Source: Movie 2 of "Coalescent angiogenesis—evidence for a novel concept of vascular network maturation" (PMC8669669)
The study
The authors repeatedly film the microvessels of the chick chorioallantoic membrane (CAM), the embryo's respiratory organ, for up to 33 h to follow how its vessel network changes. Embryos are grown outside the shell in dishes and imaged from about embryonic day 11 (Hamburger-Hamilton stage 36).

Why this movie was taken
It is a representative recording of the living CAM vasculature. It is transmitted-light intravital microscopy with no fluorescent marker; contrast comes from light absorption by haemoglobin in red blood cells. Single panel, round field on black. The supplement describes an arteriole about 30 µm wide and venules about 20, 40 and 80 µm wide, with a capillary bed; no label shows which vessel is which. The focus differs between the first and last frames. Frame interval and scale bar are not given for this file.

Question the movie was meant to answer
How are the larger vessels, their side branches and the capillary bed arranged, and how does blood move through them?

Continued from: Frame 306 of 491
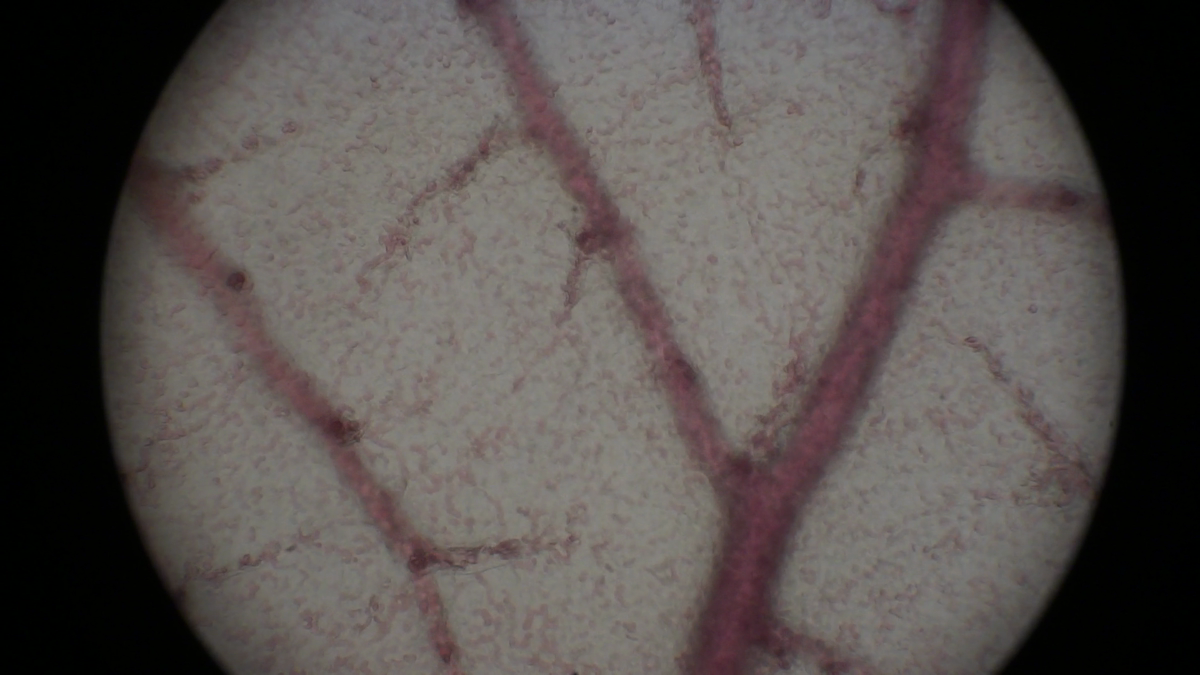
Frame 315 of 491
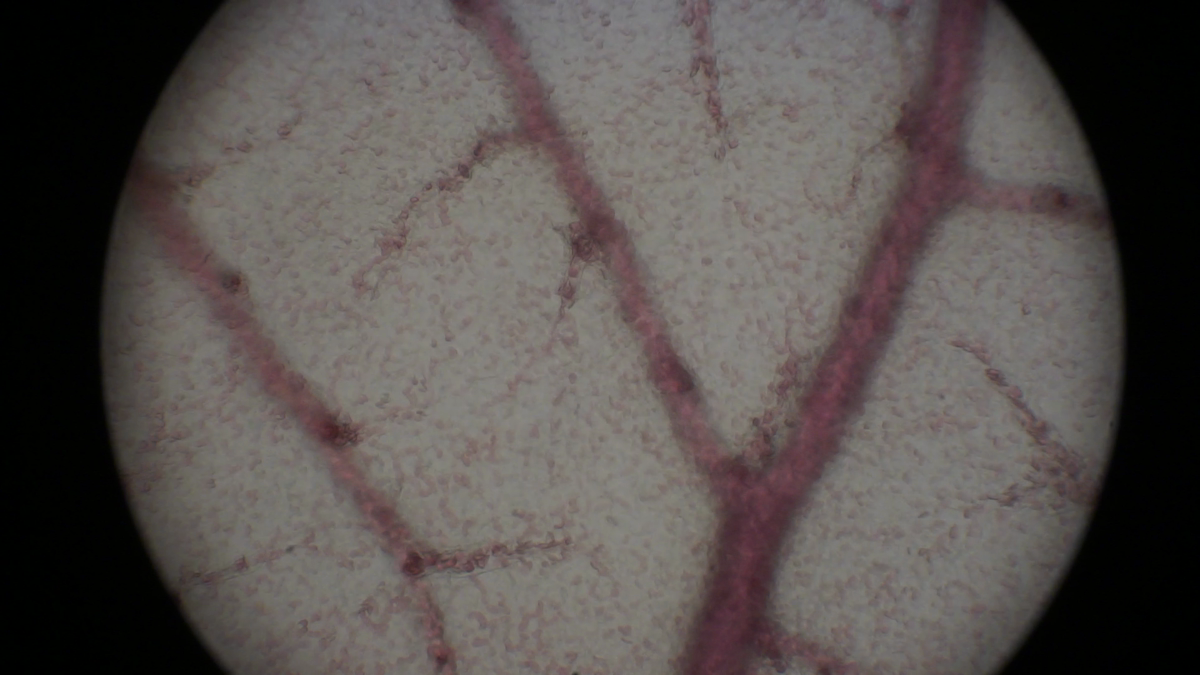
Red cells enter the root of the row below the left arm again, so the gap there was a stretch short of cells in an open vessel. The root is still sparse for the first few frames, then cells spread outward from the arm along the same curve and rejoin a far stretch that never emptied. Rapid return along an unchanged path fits a plasma-rich stretch passing outward, and argues against closure or regrowth. It happens while arterial flow is near its slowest between two pulses, so a stronger beat is not needed to explain it.

The right arm's upper spot also regains a thin, curved trail into the plexus, and the second row draining beyond that arm strengthens. The first is a feeding route and the second a collecting one, and both have intermittent cell supply. The crotch vessel alternates between separate clusters and a joined stream on its old course.

The left arm's cluster loosens into separable cells, while a spot farther along that arm looks denser, probably a riser with changing cell content, although focus could contribute. Trunk layout is unchanged.

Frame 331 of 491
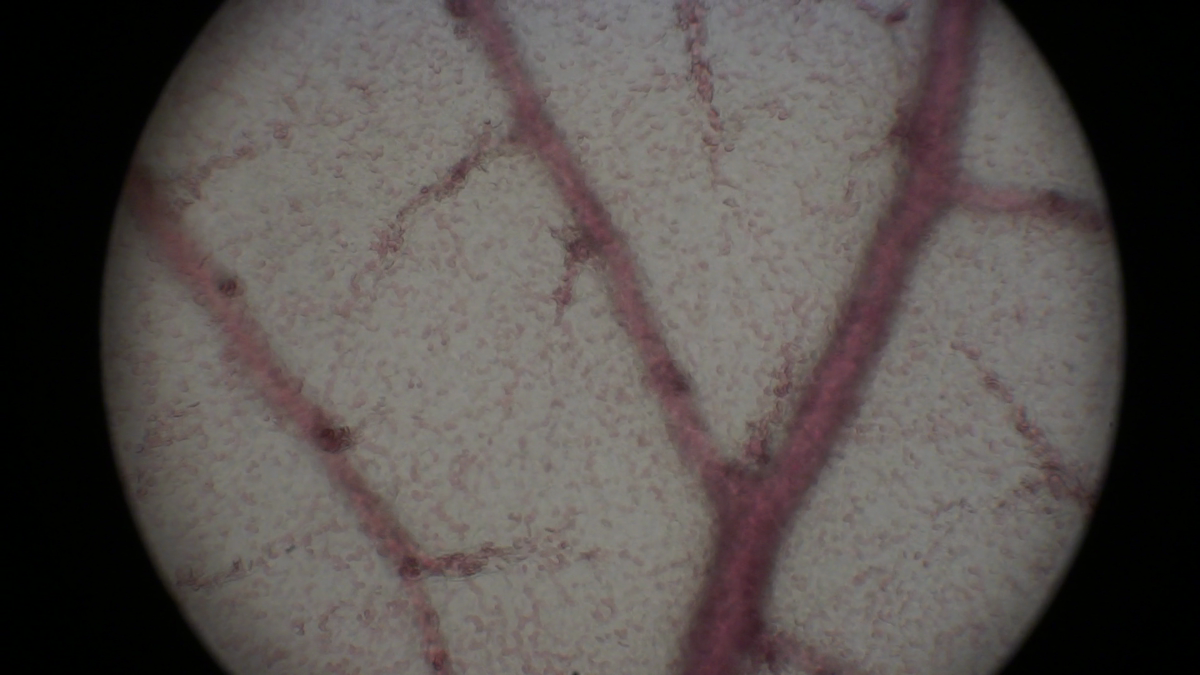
The feeding and collecting routes go on exchanging red cells, and the earlier recoveries again prove temporary. One arterial pulse passes. The root of the row below the left arm is well filled near its peak and thins afterwards, while the stretch beyond stays crowded. Such timing is suggestive, but across the recording this root follows the pulse only weakly, so irregular division of cells and plasma still matters more. The right arm's upper spot keeps only a short remnant of its curved trail.

On the collecting side, the fine vessel between the arms can be traced slightly deeper into the plexus as a faint incoming file. The separate vessel's side branch receives scattered cells from farther out while its stream loosens, and the second row beyond the right arm weakens and partly returns. Losses and gains at the same time still fit uneven cell content rather than a change in overall flow. The crotch vessel regroups its cells on its old course.

The left arm, the separate vessel and the root of the right arm's lateral branch look slimmer or paler to the eye, but the trunk and the arms hold their calibre, so this is not constriction.

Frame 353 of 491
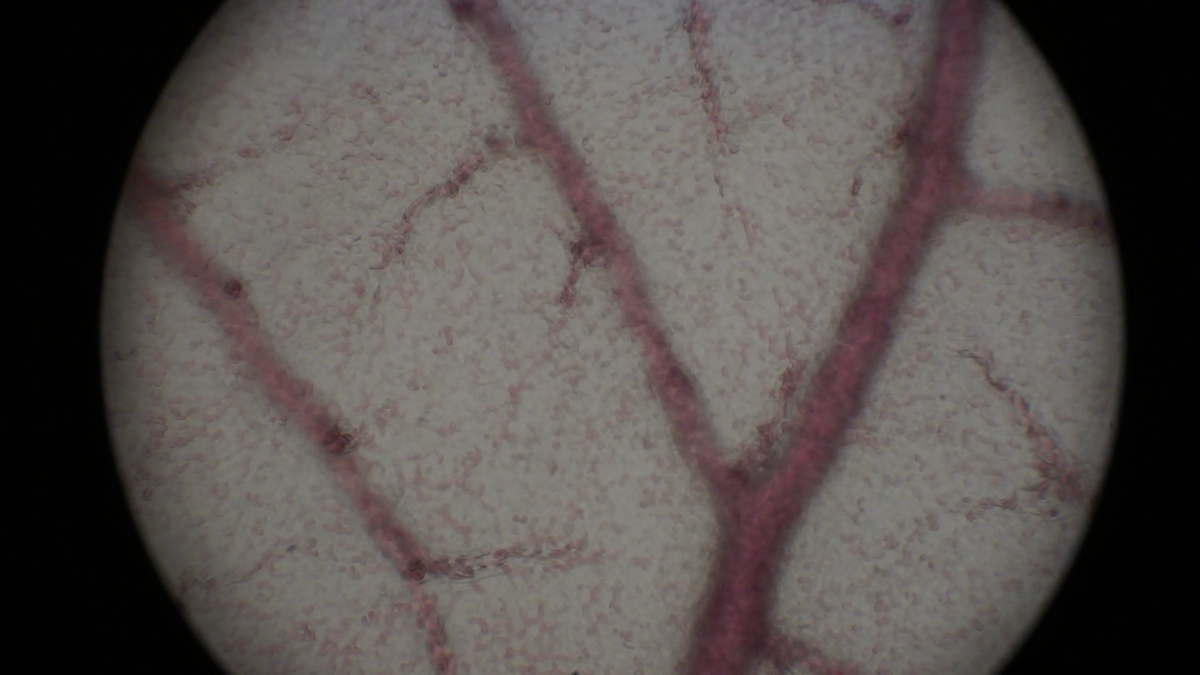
Capillary files can now be seen handing red cells to a venule. The fine vessel between the arms of the Y shows this best: a broken single file of elongated cells comes from deeper in the plexus and runs into its narrowing tip, then joins the more crowded stream that leaves the plexus. That taper suggests a lumen narrowing towards capillary width at its upstream end, where cells must line up, and filling of an existing route explains it more simply than sprouting.

Beyond the right arm, the fine collecting vessel is traced back to a hooked tip, and the second row meeting it, weak early, returns later. On the feeding side, the crotch vessel's clusters join midway into a looser stream reaching from the junction. The right arm's upper spot loses its trail except for a small isolated group of cells, still fitting local partitioning of cells and plasma.

One arterial pulse passes and the same directions hold in both sets of vessels. The trunks show no convincing calibre change.

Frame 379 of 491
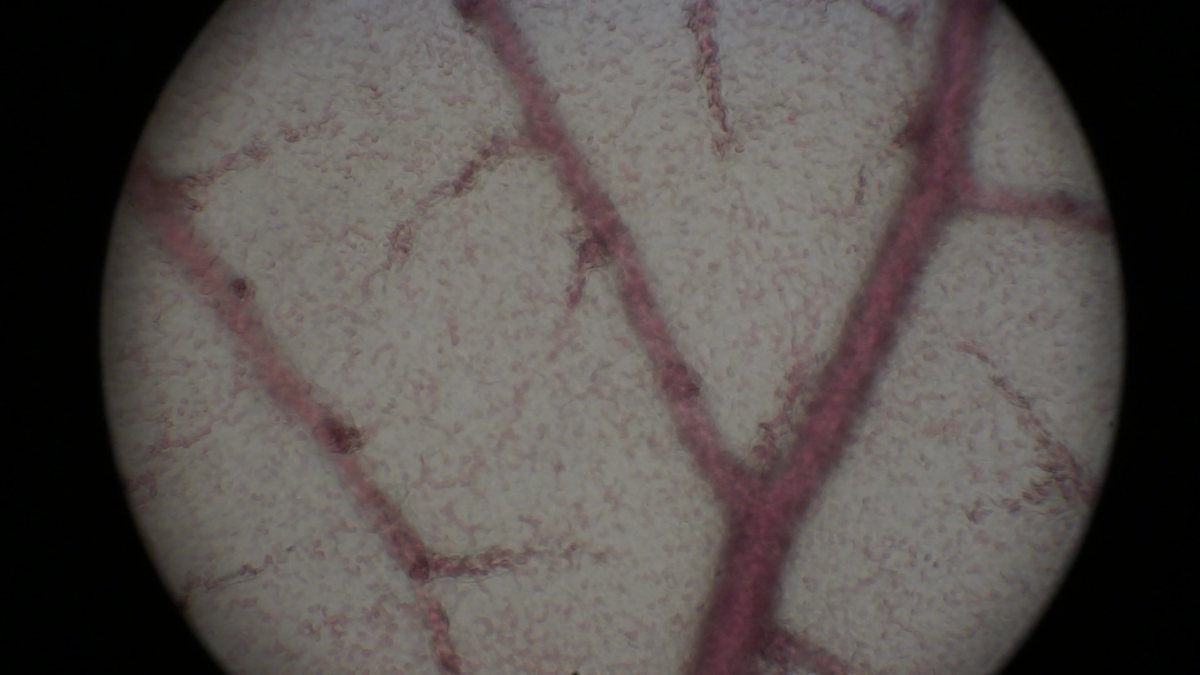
Cell supply shifts among fixed routes as one more arterial pulse passes. The fine vessel between the arms of the Y is no longer fed by the single file that had run into it and ends in a crowded tip. Its visible reach varied along the way, and its cells kept flowing out of the plexus, so the capillary upstream was probably left with plasma, not pruned.

On the feeding side, the row below the left arm breaks into a packed stretch and a separate far cluster, both moving outward with a gap between them. Other routes gain cells: the uppermost side branch of the separate vessel brings cells in from the plexus as a more continuous stream, and the second row draining beyond the right arm ends as a looser, broader group. The crotch vessel again regroups its cells on its old course.

The left arm's lower dense spot now resolves partly into cells, which supports a riser stacked with erythrocytes, although focus may help. Trunk layout and calibre are unchanged.

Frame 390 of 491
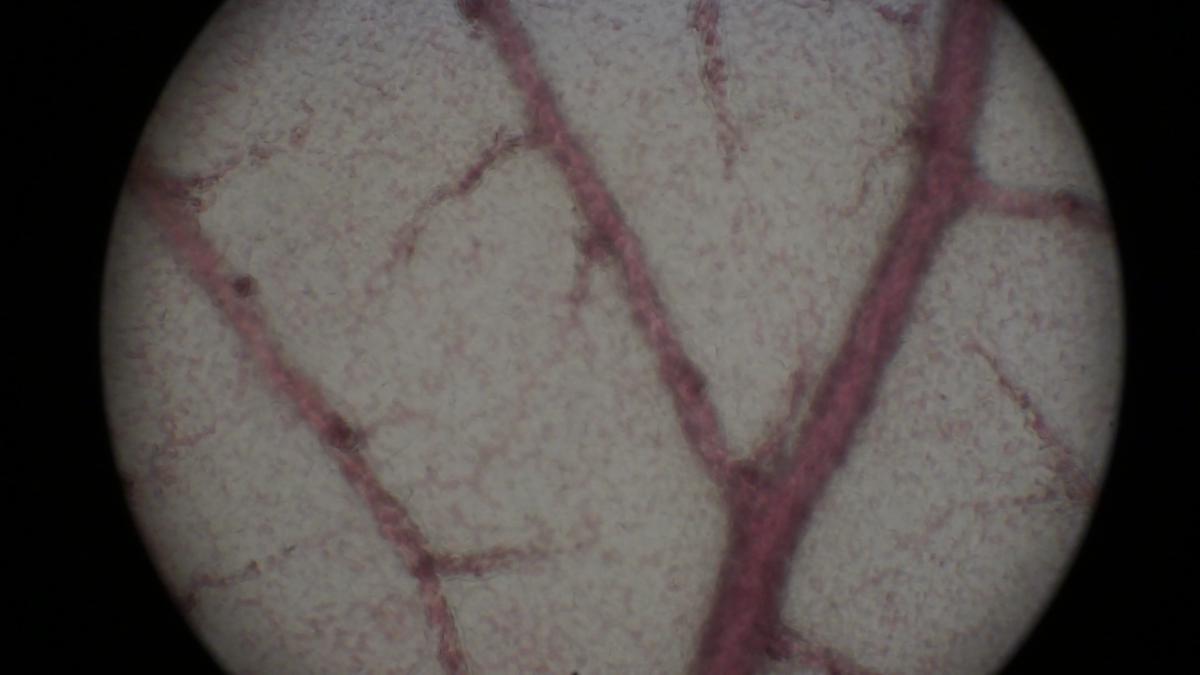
A fresh arterial pulse builds through the interval, and red cells reconnect feeding routes that had broken up, without changing the network. The row below the left arm closes its gap and forms an almost continuous thin stream out to its far stretch, so the gap was an open segment short of cells. The right arm's upper spot sends out a clear curved trail midway, weaker at the end. On the collecting side, a faint file again runs into the fine vessel between the arms. Their return supports plasma filling over pruning.

The second row beyond the right arm looks paler and the separate vessel's side branch narrower, but these changes come as the plexus blurs, so they may be optical. The crotch vessel's loose clusters draw into a thinner, more joined stream, and a dense spot becomes clear where it leaves the trunk, probably cells stacked in that connection.

Plexus cells blur while trunk edges sharpen, so focus has probably moved deeper. The left arm looks slimmer but its column keeps the same width, so this is not constriction.

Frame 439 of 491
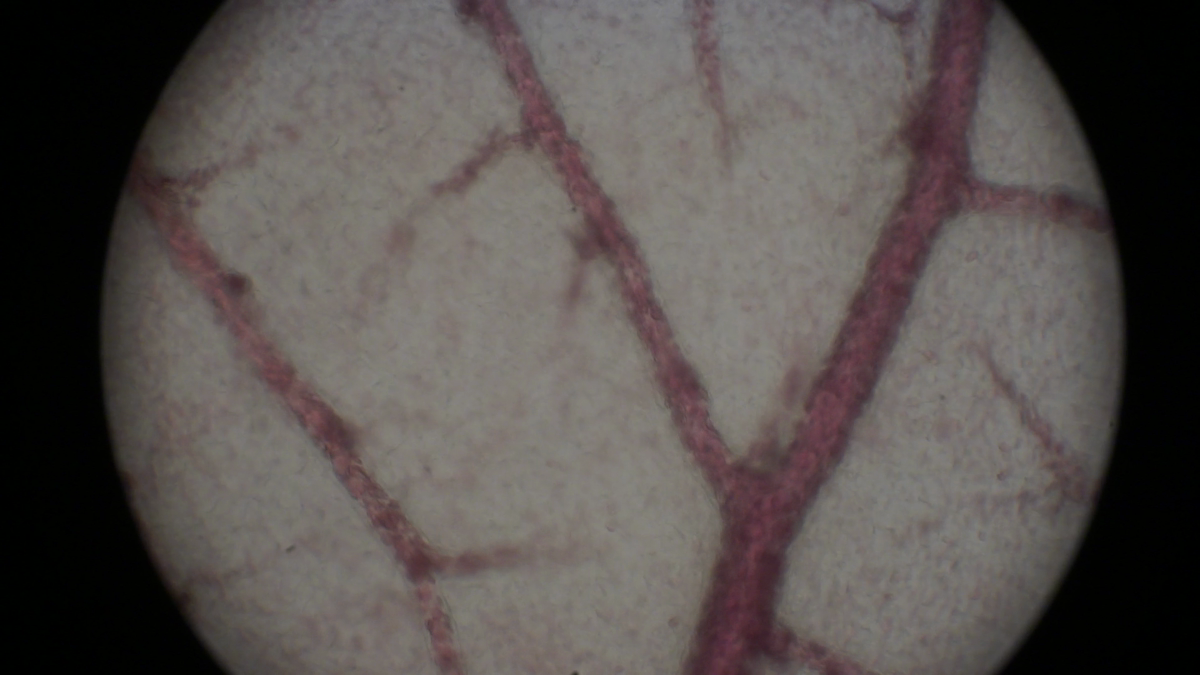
The trunks still carry dense blood along unchanged courses, and two things become visible as the focal plane shifts gradually to trunk level: their layering and their pulsing flow. The plexus cells dissolve into haze while the left arm and separate vessel resolve into closely packed erythrocytes, so the earlier continuous column was partly a focus effect. Cells in both arms now clearly run away from the junction. With each of two pulses the right arm turns to lengthwise streaks as cells speed up, then to separate cells as they slow. The left arm shows pale flecks and streaks from early in the interval, so its column already contains gaps, probably plasma between cells.

The dense spots on the separate vessel and the right arm's upper spot soften as the trunks beside them sharpen, and side branches are clearest at their roots and blur outward. This is good support for risers linking deeper trunks to the plexus. The crotch vessel also blurs on its old course, so it probably rises too.

The row below the left arm ends as a packed proximal stretch, a pale gap and a hazy far cluster; blur may exaggerate the gap. Fading capillary trails are not evidence of lost perfusion, and trunk calibre holds.

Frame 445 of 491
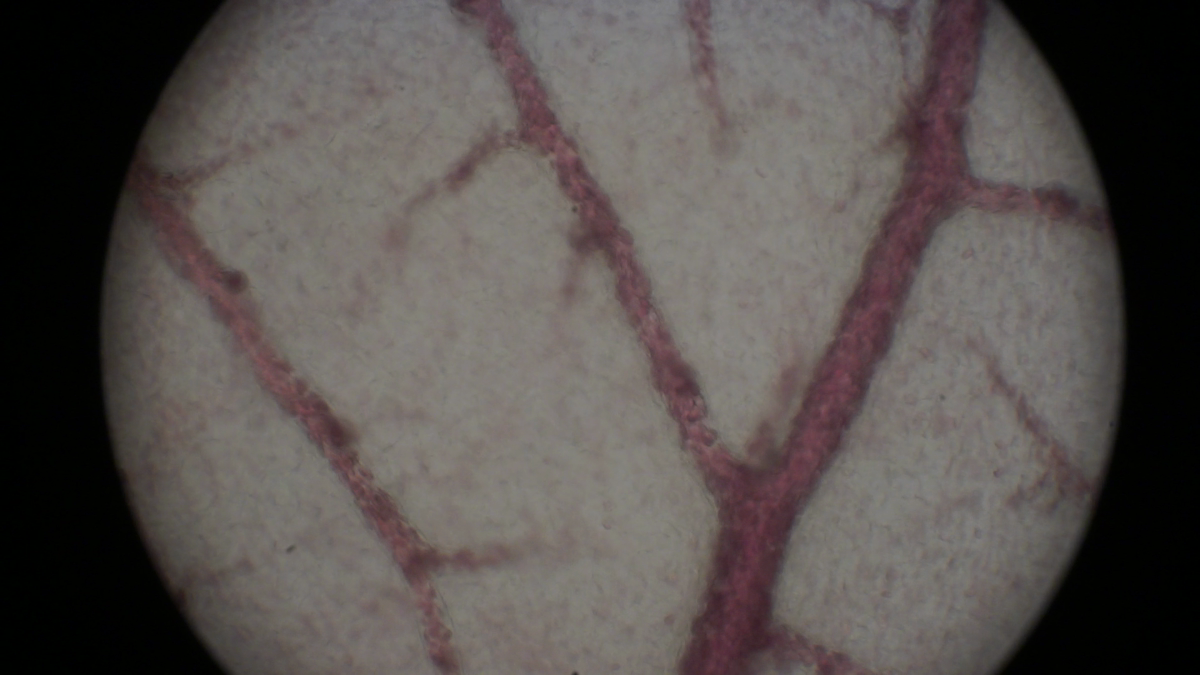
The arterial tree is in the slow phase between pulses, so individual red cells stand out in the left arm of the Y. Between the junction and the arm's lower dense spot, the packed column loosens repeatedly and ends as separable erythrocytes with pale gaps and a scalloped edge. The thinning comes and goes within a few frames as cells move away from the junction, with the arm's course and width unchanged, so fewer cells, probably with plasma between them and along the wall, explain it better than constriction. Slow flow helps to reveal the gaps. The wider right arm and the trunk remain densely filled, as expected if a wider vessel averages over more cells.

The row below the left arm again links its packed stretch to the hazy far cells by a thin file moving outward, so its gap was temporary. The separate vessel's side branch thins but still collects from as far away, and the fine vessel between the arms begins in a small, blurred cluster. Focus stays near trunk level, which limits judgement of the capillaries.

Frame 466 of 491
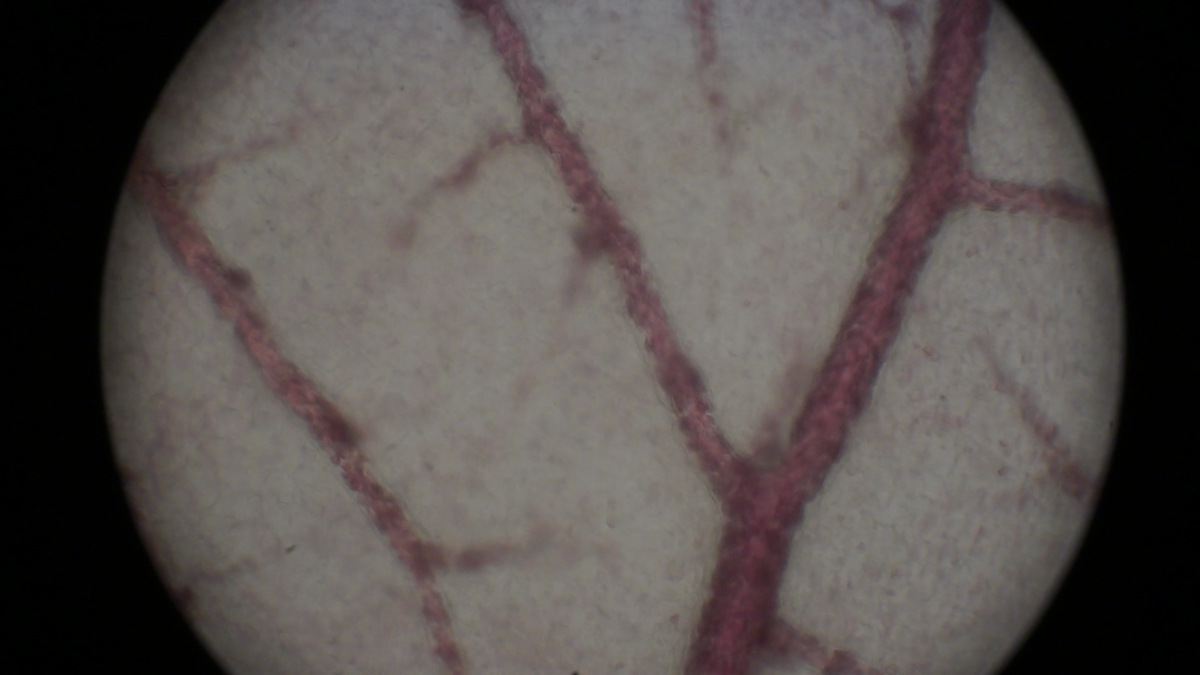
One full arterial pulse passes through the Y, and the appearance of its blood follows it. As flow surges early in the interval, the loosened segment of the left arm becomes a fuller, smoother column. Small pale gaps appear at varying positions while the dense spot just beyond stays put, which supports passing differences in cell content over a narrowed lumen. A faint line beside the arm's column may mark a plasma margin and the wall, though an optical edge effect could look similar.

The right arm, smoother and streaked during the surge, ends with visible cell texture, pale flecks and a scalloped edge as flow slows again, so its cells stop smearing and can be told apart. The joined trunk keeps its width, so no constriction is seen.

On the collecting side, the second row beyond the right arm almost disappears and the fine vessel it meets pales, while the fine vessel between the arms becomes a thin, broken file. With the plexus blurred, lost contrast and fewer cells cannot be separated. The crotch vessel keeps its course.

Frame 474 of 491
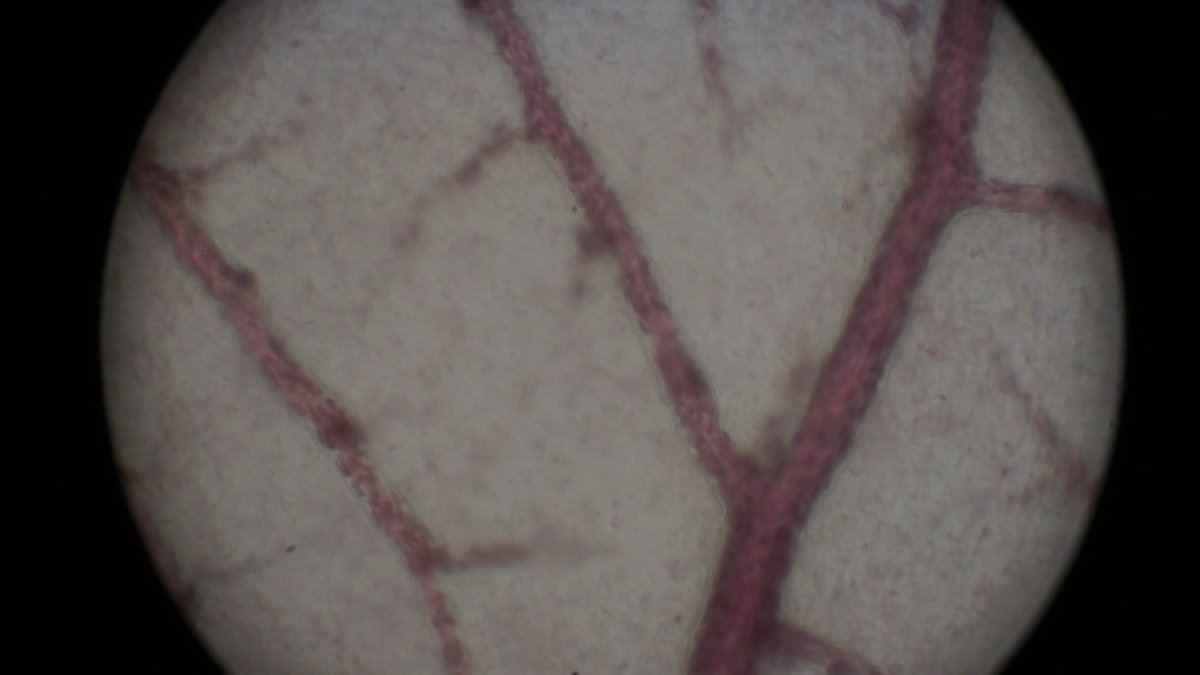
A new arterial pulse reaches its peak, and the right arm shows the speed of its blood: it loses its coarse cell texture early and becomes a smoother column with faint lengthwise streaks. The same change came with earlier pulses at nearly constant focus, so cells smeared by their own motion explain it best, perhaps helped by alignment with the flow. In the left arm, pale flecks come and go, most often between the junction and the lower dense spot. Blood reaches this stretch before the spot, so a connection at the spot is unlikely to cause them; uneven mixing of cells and plasma coming from the junction is more plausible. The arms keep their calibre through the surge, which argues against constriction.

Among the branches, the fine collecting vessel between the arms carries a longer file again, and the separate vessel's side branch is traced slightly farther out. The row below the left arm, on the feeding side, separates into a packed stretch and a far cluster. These opposing changes fit uneven cell delivery, though the blurred plexus limits that reading.

